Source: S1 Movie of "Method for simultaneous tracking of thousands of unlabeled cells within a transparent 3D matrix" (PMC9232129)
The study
The authors film unlabeled human neutrophils, freshly isolated from blood, in a 10 µl droplet of collagen I (4 to 5 mm wide, over 1 mm high, about 3000 cells). A lensless in-line holographic setup (green LED, pinhole, camera sensor) inside a 37°C incubator records diffraction patterns, from which images at many heights are computed.

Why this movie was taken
It is a typical example of the migration assay. After the collagen gelled, it was overlaid with medium containing 100 ng/ml interleukin-8 (IL-8), a chemoattractant that diffuses from the medium into the droplet; recording started immediately. Single panel, no fluorescent markers: each frame is a phase shift minimum projection, keeping the darkest value along the height axis, so all depths are collapsed into one xy view. Cells are dark spots. The crop shows roughly a quarter of the droplet. 300 frames, one every 4 s, about 20 min in total. No clock or scale bar; the scale of this crop is not stated.

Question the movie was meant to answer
How do the neutrophils behave over time when IL-8 is present in the medium around the droplet, and does this depend on position in the droplet?

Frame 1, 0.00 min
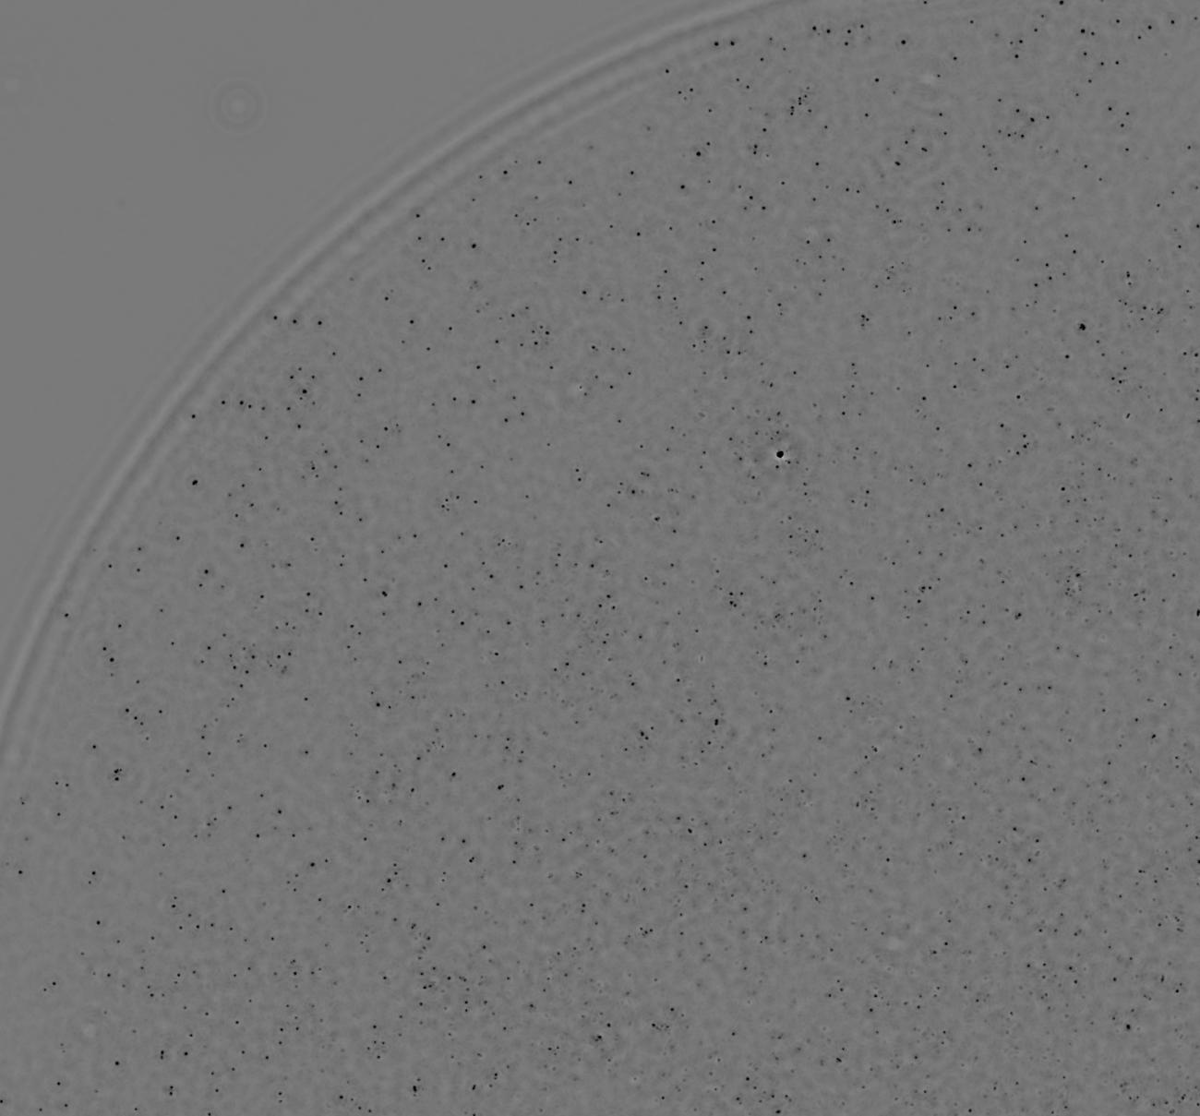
The system is a population of human neutrophils embedded in a collagen I dome, with the curved rim of the gel separating them from cell-free medium containing IL-8. Neutrophils detect IL-8 through the G-protein-coupled receptors CXCR1 and CXCR2. In other work, Gi signalling from these receptors drives actin polymerisation at a leading edge and myosin contraction at the rear, so the cells squeeze between fibres at roughly 10 µm per minute in IL-8-treated collagen, while fewer than 10% migrate unstimulated (PMC4320071). IL-8 is small (about 8 kDa) and should spread about half a millimetre on average within 20 minutes, with a dilute front running further, reaching cells near the gel surface first. The experiment therefore asks whether cells start moving, whether they head outward, and whether the response begins near the gel surface and spreads inward.

At this moment the neutrophils are dispersed through the gel as mostly compact, separate spots, with no accumulation along the rim, as expected before chemotaxis has redistributed them. They appear denser toward the droplet's interior, probably because the dome is thicker there and the projection stacks more cells, so this need not mean true crowding. The dome's upper surface also faces the medium, so some migration may be vertical and hidden here. One frame cannot show whether any cell is already moving.

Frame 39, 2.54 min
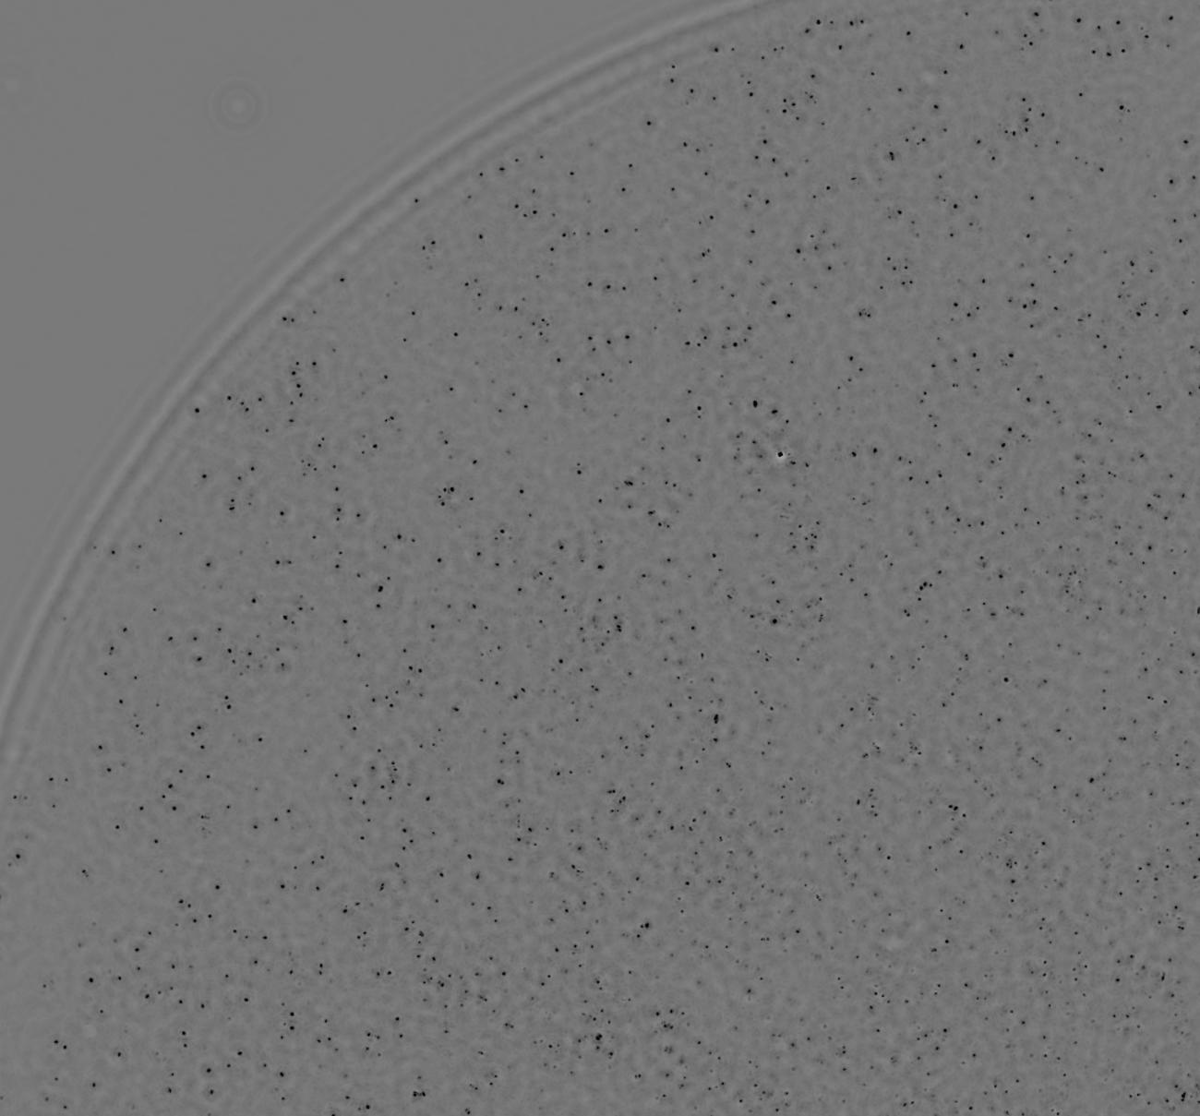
The neutrophils are being switched on from the gel's edge inward. At first nearly all sit still; half of those in the outer few hundred micrometres are crawling by about 1 minute, and half of those roughly 0.8 mm inside the rim by about 1.8 minutes (scaled to a droplet radius of 2 to 2.5 mm), while most near the droplet's centre remain almost static. The newly motile cells already have a direction: nearly nine in ten movers in a belt about 0.3 to 0.7 mm inside the rim head outward, and that heading turns with the arc, as a response to IL-8 entering from the medium would. A warming gel is a poor alternative, because heat crosses a millimetre in seconds, but another medium component could act similarly and this movie has no IL-8-free control.

In other work fewer than 10% of neutrophils migrate in collagen without stimulation (PMC4320071), which fits the quiet start. The rim stays put, and the still central cells share only a slight common drift, so the gel is not carrying the movers. Cells also darken around the time they start to crawl, whereas those that stay still do not, probably reflecting a change of shape as they polarise. No rim accumulation has formed yet.

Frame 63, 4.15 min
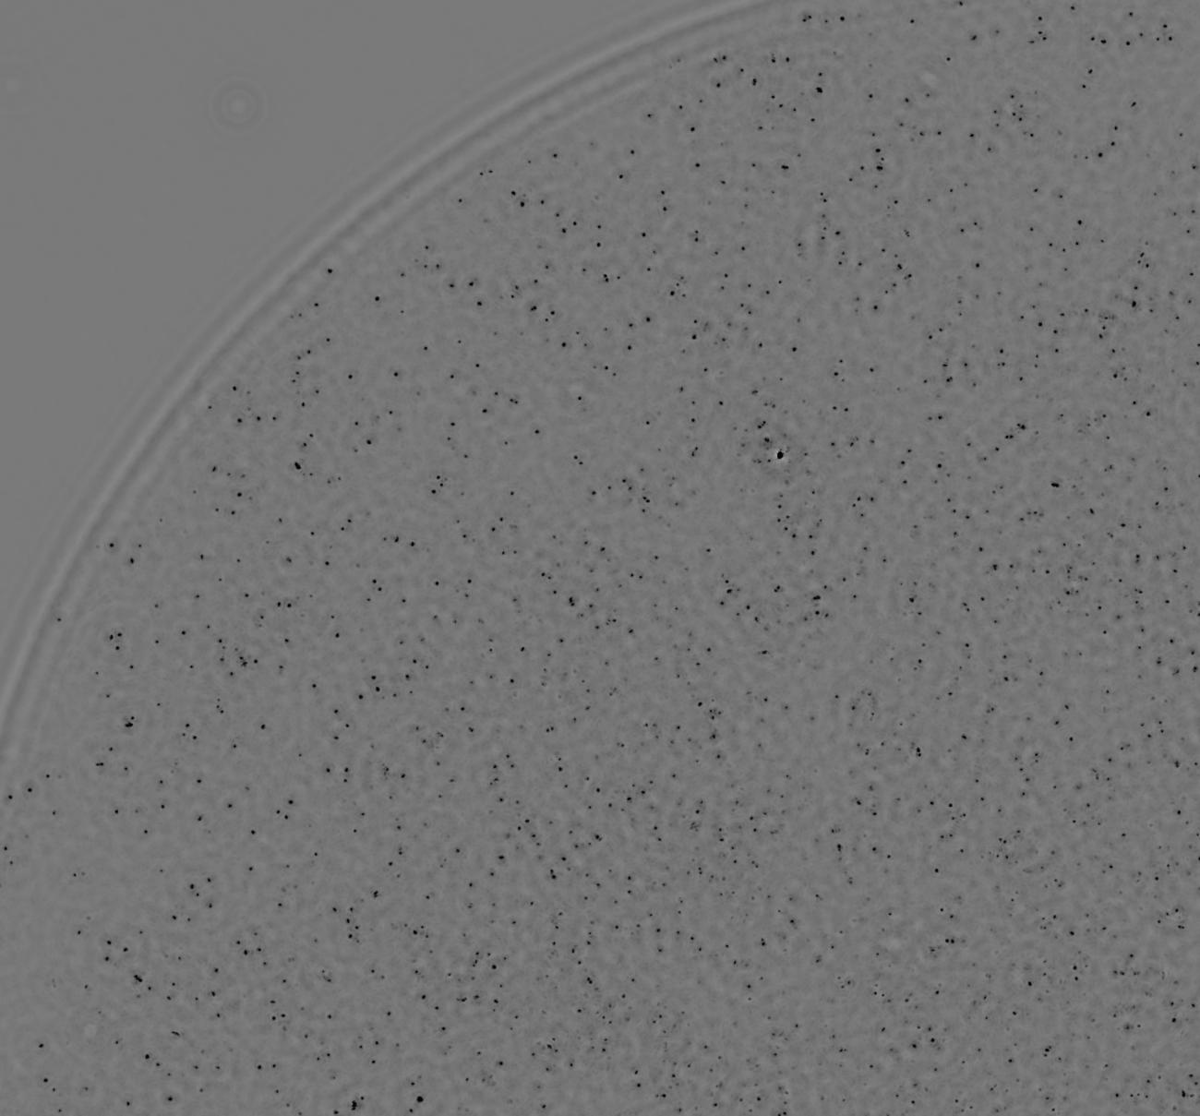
The wave of activation sweeps deeper into the droplet, and the cells it has reached are migrating outward together. About nine in ten neutrophils in the outer gel now crawl, and roughly 80% of the movers there and in the middle of the field head outward, at a net 10 to 15 µm per minute. Half the cells 0.9 to 1.1 mm inside the rim have started by about 2.7 minutes and half of those around 1.5 mm inside by about 3.5 minutes, but only about a third move near the droplet's centre. Each cell still takes its own wandering path, so the shared bias is easily missed by eye.

IL-8 cannot have diffused 1.5 mm sideways in 3.5 minutes. The deeper onset therefore suggests that it also enters through the dome's upper surface, and that start time follows distance to the nearest surface rather than to the visible rim. Cells right beside the rim are less biased than those behind them, about 60% outward.

Brief overlaps between neighbours come and go, without clustering beyond chance. In other settings, neutrophil swarming driven by leukotriene B4 relay produces tightening clusters; none appears here.

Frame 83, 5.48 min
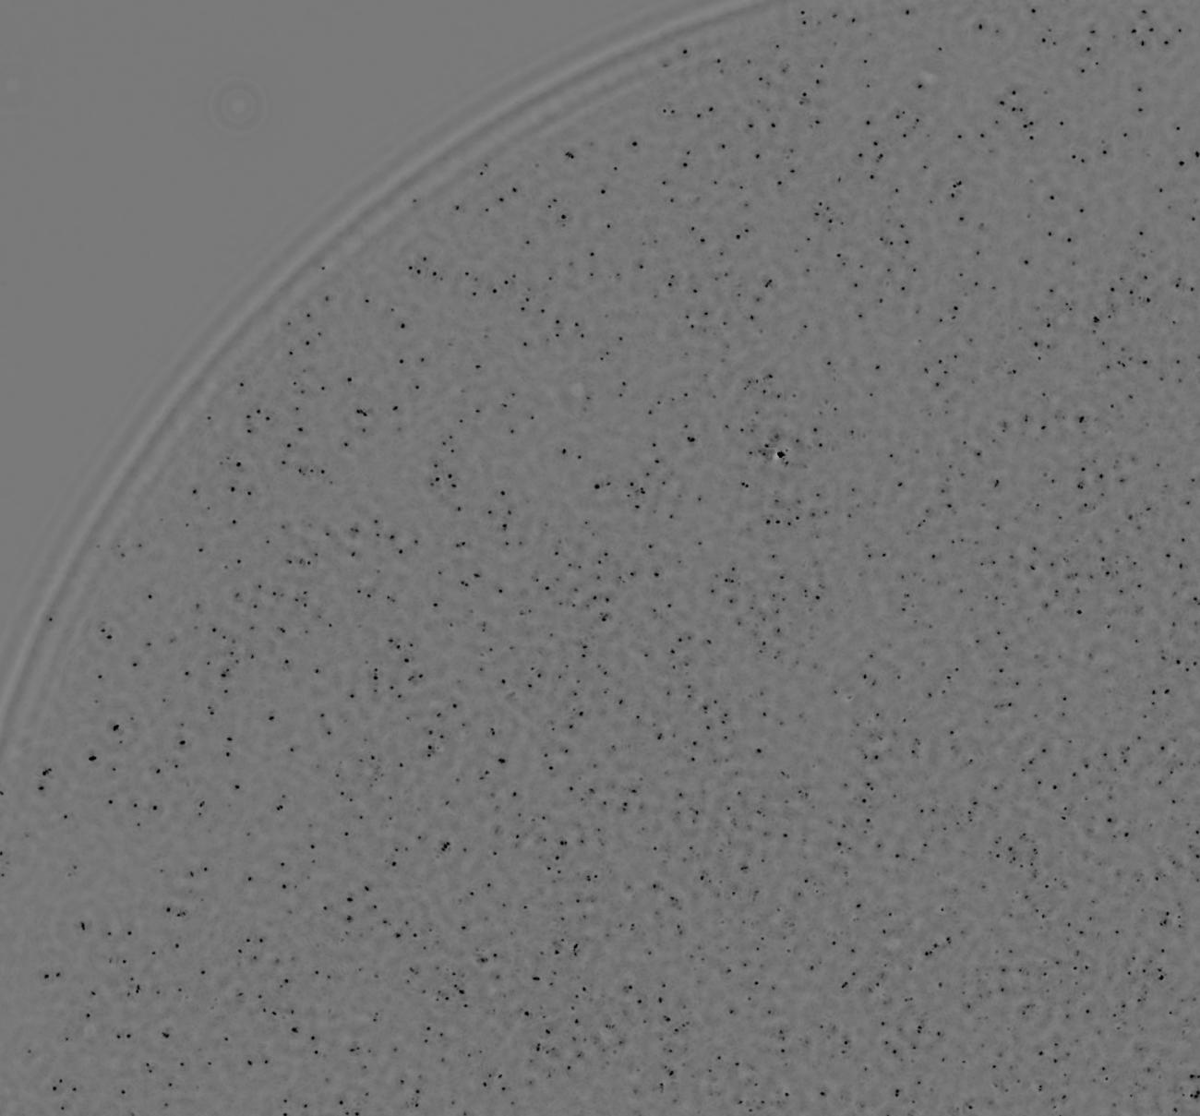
Motility now reaches the droplet's centre, completing the inward spread of activation. Half the cells there are crawling by about 4.7 minutes, against about 1 minute beside the rim. Farther out, more than nine in ten move, and just over three quarters of the movers in the broad belt about 0.3 to 1.3 mm inside the rim head outward. This is what chemotaxis up a fresh IL-8 gradient should look like at population level, although any one cell meanders and about a quarter go the other way.

Cells within about 0.15 mm of the rim show almost no outward preference over this interval, although they move as actively as their neighbours. They may already sit in nearly uniform, high IL-8, or their movement may be deflected along the thin gel edge; both are guesses. Central cells also lack a clear direction in this view, as expected if their gradient points mainly upward toward the dome's surface and is lost in projection.

Neighbours that briefly merge, such as a pair between the bright-edged particle and the upper rim, separate again within seconds. This fits cells passing at different depths better than adhesion or an early swarm.

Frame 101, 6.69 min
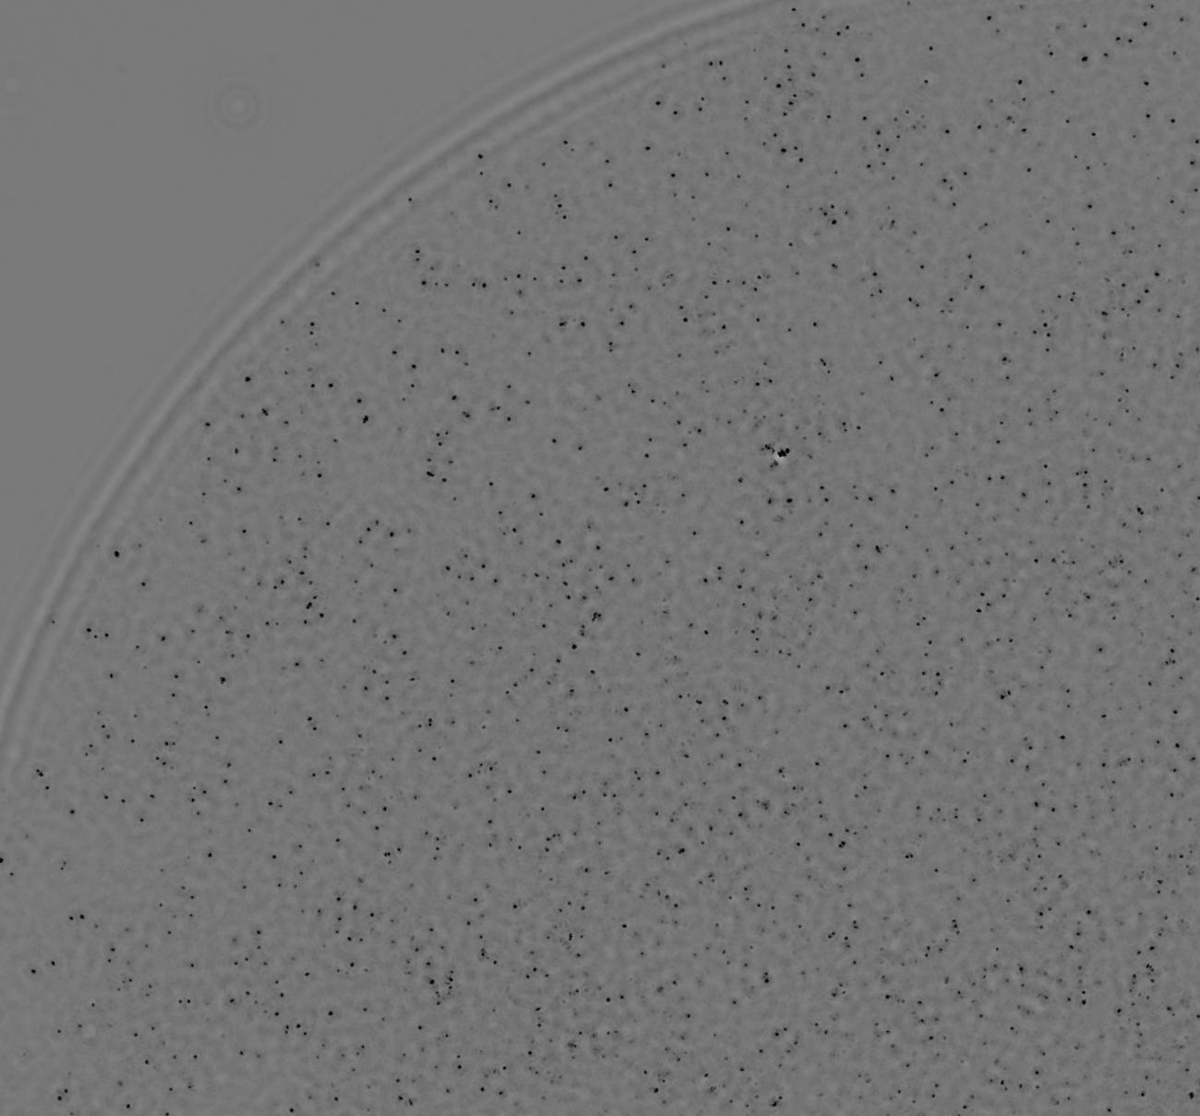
Nearly the whole population is now motile, and its outward bias is strongest well behind the rim. In the belt about 0.3 to 1.3 mm inside the gel, roughly 78% of moving neutrophils head outward, giving a mean outward drift of about 6 to 8 µm per minute on top of much wandering. Central cells have joined in, with over 80% moving, but show little preferred direction in projection. Shared guidance in the belt fits IL-8 biasing which pseudopods persist.

At the edge the preference is weaker, about 63% outward, with some cells stepping inward or along the rim. One cell behind the middle of the arc has reached the rim's inner fringe, and a small trio behind the lower arc ends slightly nearer the boundary, while a few others there hardly move. The rim itself does not shift, so the gel has not carried these cells outward.

No loose group tightens into a lasting cluster, and no dense band has formed against the rim. With a drift of only several micrometres per minute, redistribution is still too small to see.

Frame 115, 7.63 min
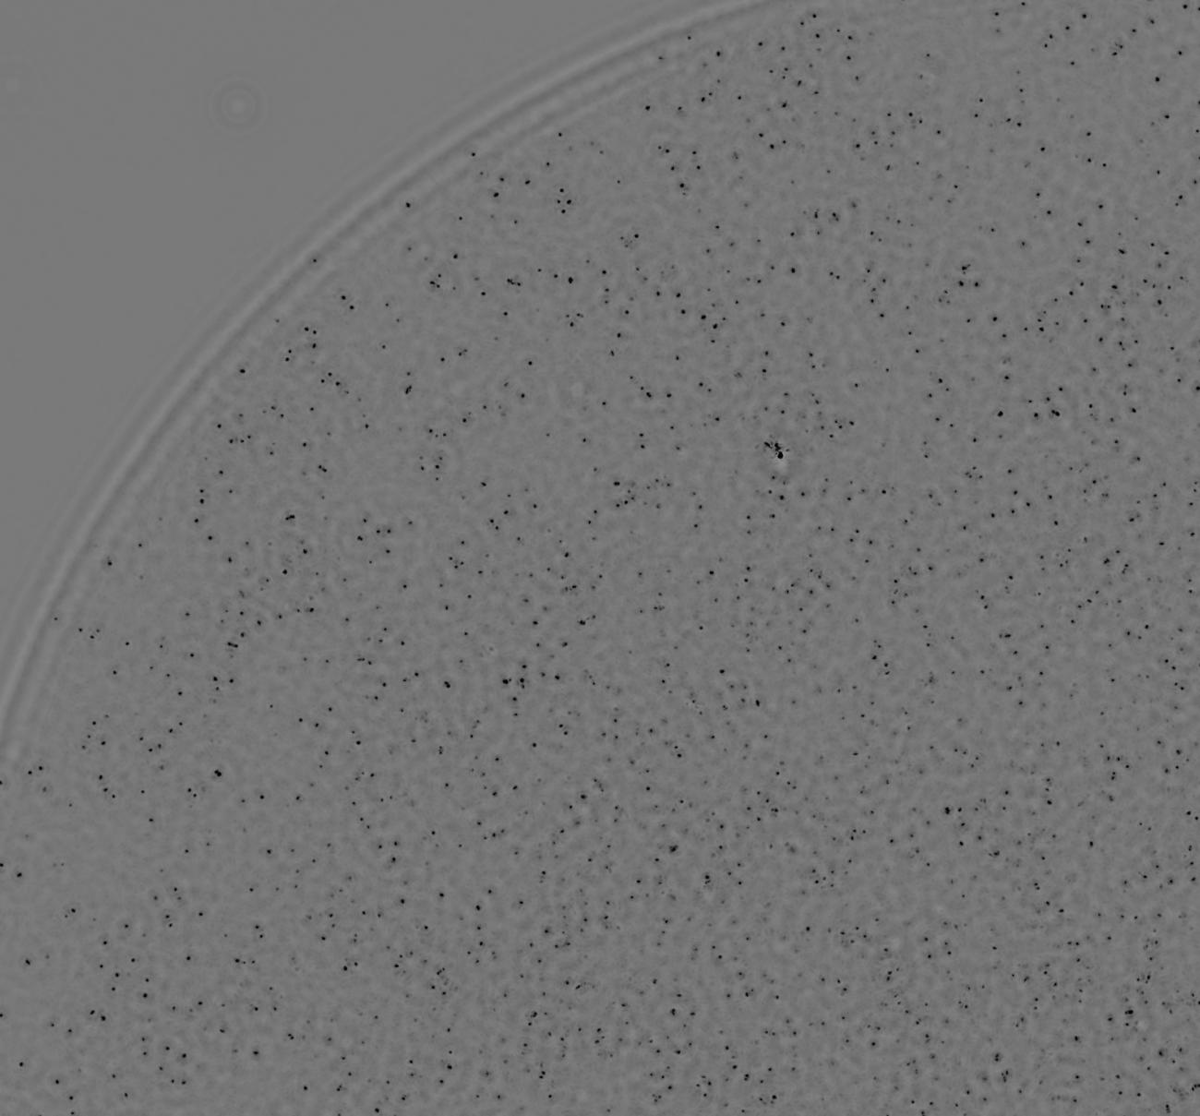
The neutrophils are now active everywhere, with more than nine in ten crawling from the middle of the droplet outward. Their net speed in the belt behind the rim has climbed to about 15 to 19 µm per minute. About three quarters of movers 0.3 to 1.3 mm inside the gel still head outward. Persistence of this bias across successive intervals and hundreds of cells is hard to get from independent random walks and supports IL-8 guidance through CXCR1/2, though no IL-8-free control is shown.

At the edge about two thirds of movers go outward. The trio behind the lower arc keeps its loose formation while stepping slightly closer to the boundary, and a neighbour hardly changes its distance from the rim, so edge behaviour is uneven. Central cells show only a weak outward preference.

Deeper in, a few cells draw into a tighter knot over roughly the last 20 seconds, still as separate spots. This is probably a chance crossing, possibly at different depths; an early swarm would need to persist and recruit more cells. No band or depleted zone has formed at the rim.

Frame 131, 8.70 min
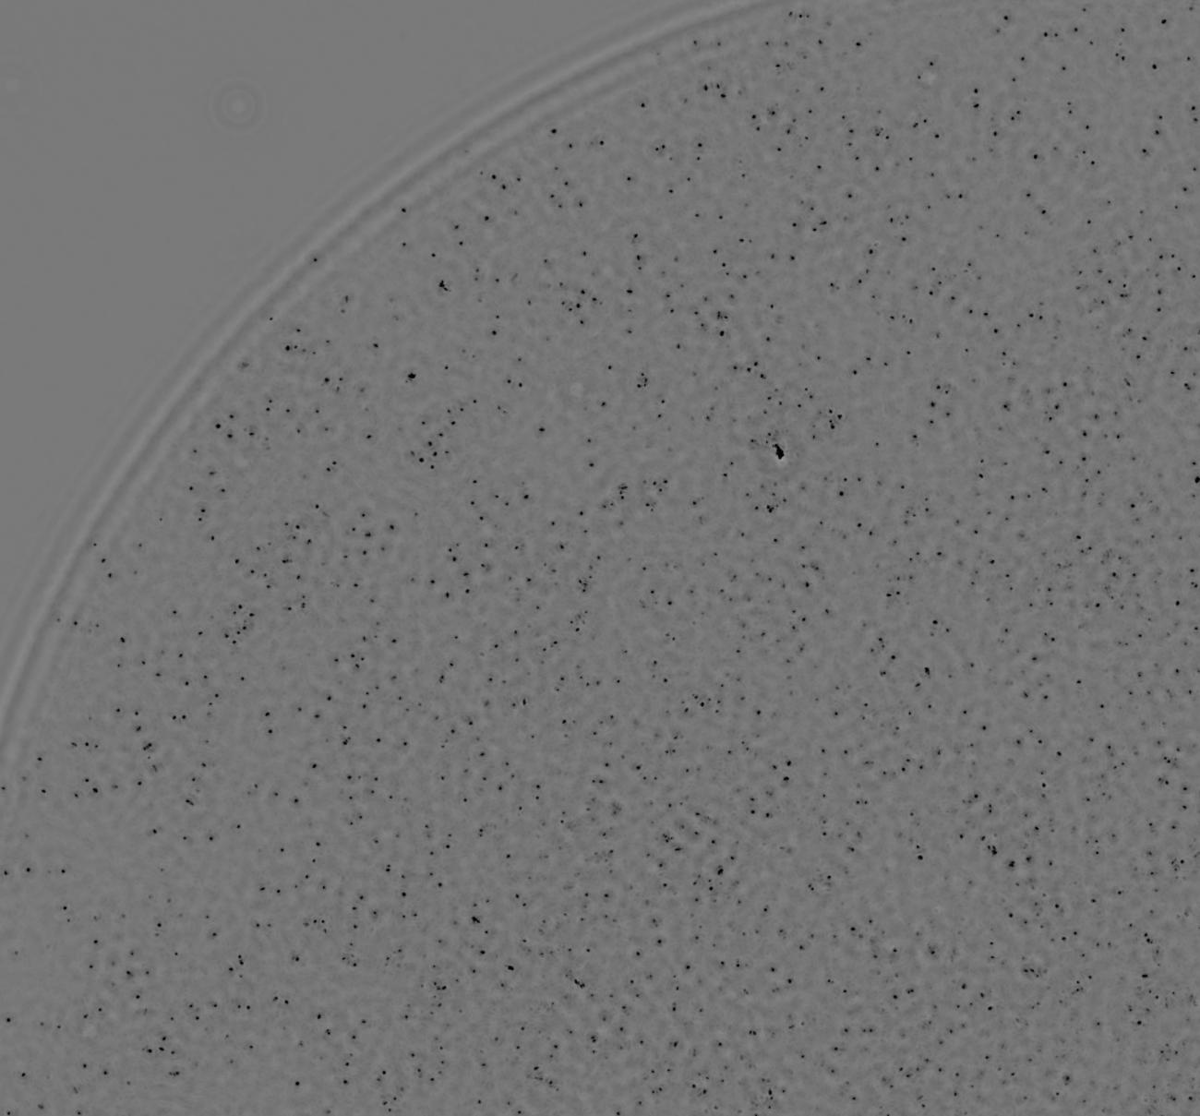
Guided migration continues at full speed in the gel behind the rim. About 70 to 74% of moving neutrophils there head outward, slightly fewer than a few minutes ago, while those near the droplet's centre show no preference in projection. Movement and direction therefore separate: nearly all cells are switched on, but only those with a sideways component to their IL-8 gradient should show a shared heading in this view.

At the edge about two thirds of movers go outward, unevenly. The trio behind the lower arc spreads apart, with its leading member slightly closer to the boundary while the rearmost hardly advances. Unequal progress fits cells that each read the gradient and negotiate collagen pores separately.

The interior knot loosens quickly and is gone by now, supporting a chance crossing rather than an early swarm. A small group behind the upper arc draws into a compact clump, which could be contact or overlap at different depths. Deeper inside, a denser patch emerges over the last half minute, but its regular, striped spacing suggests interference between neighbouring cells' diffraction patterns, so it is not reliable evidence of recruitment.

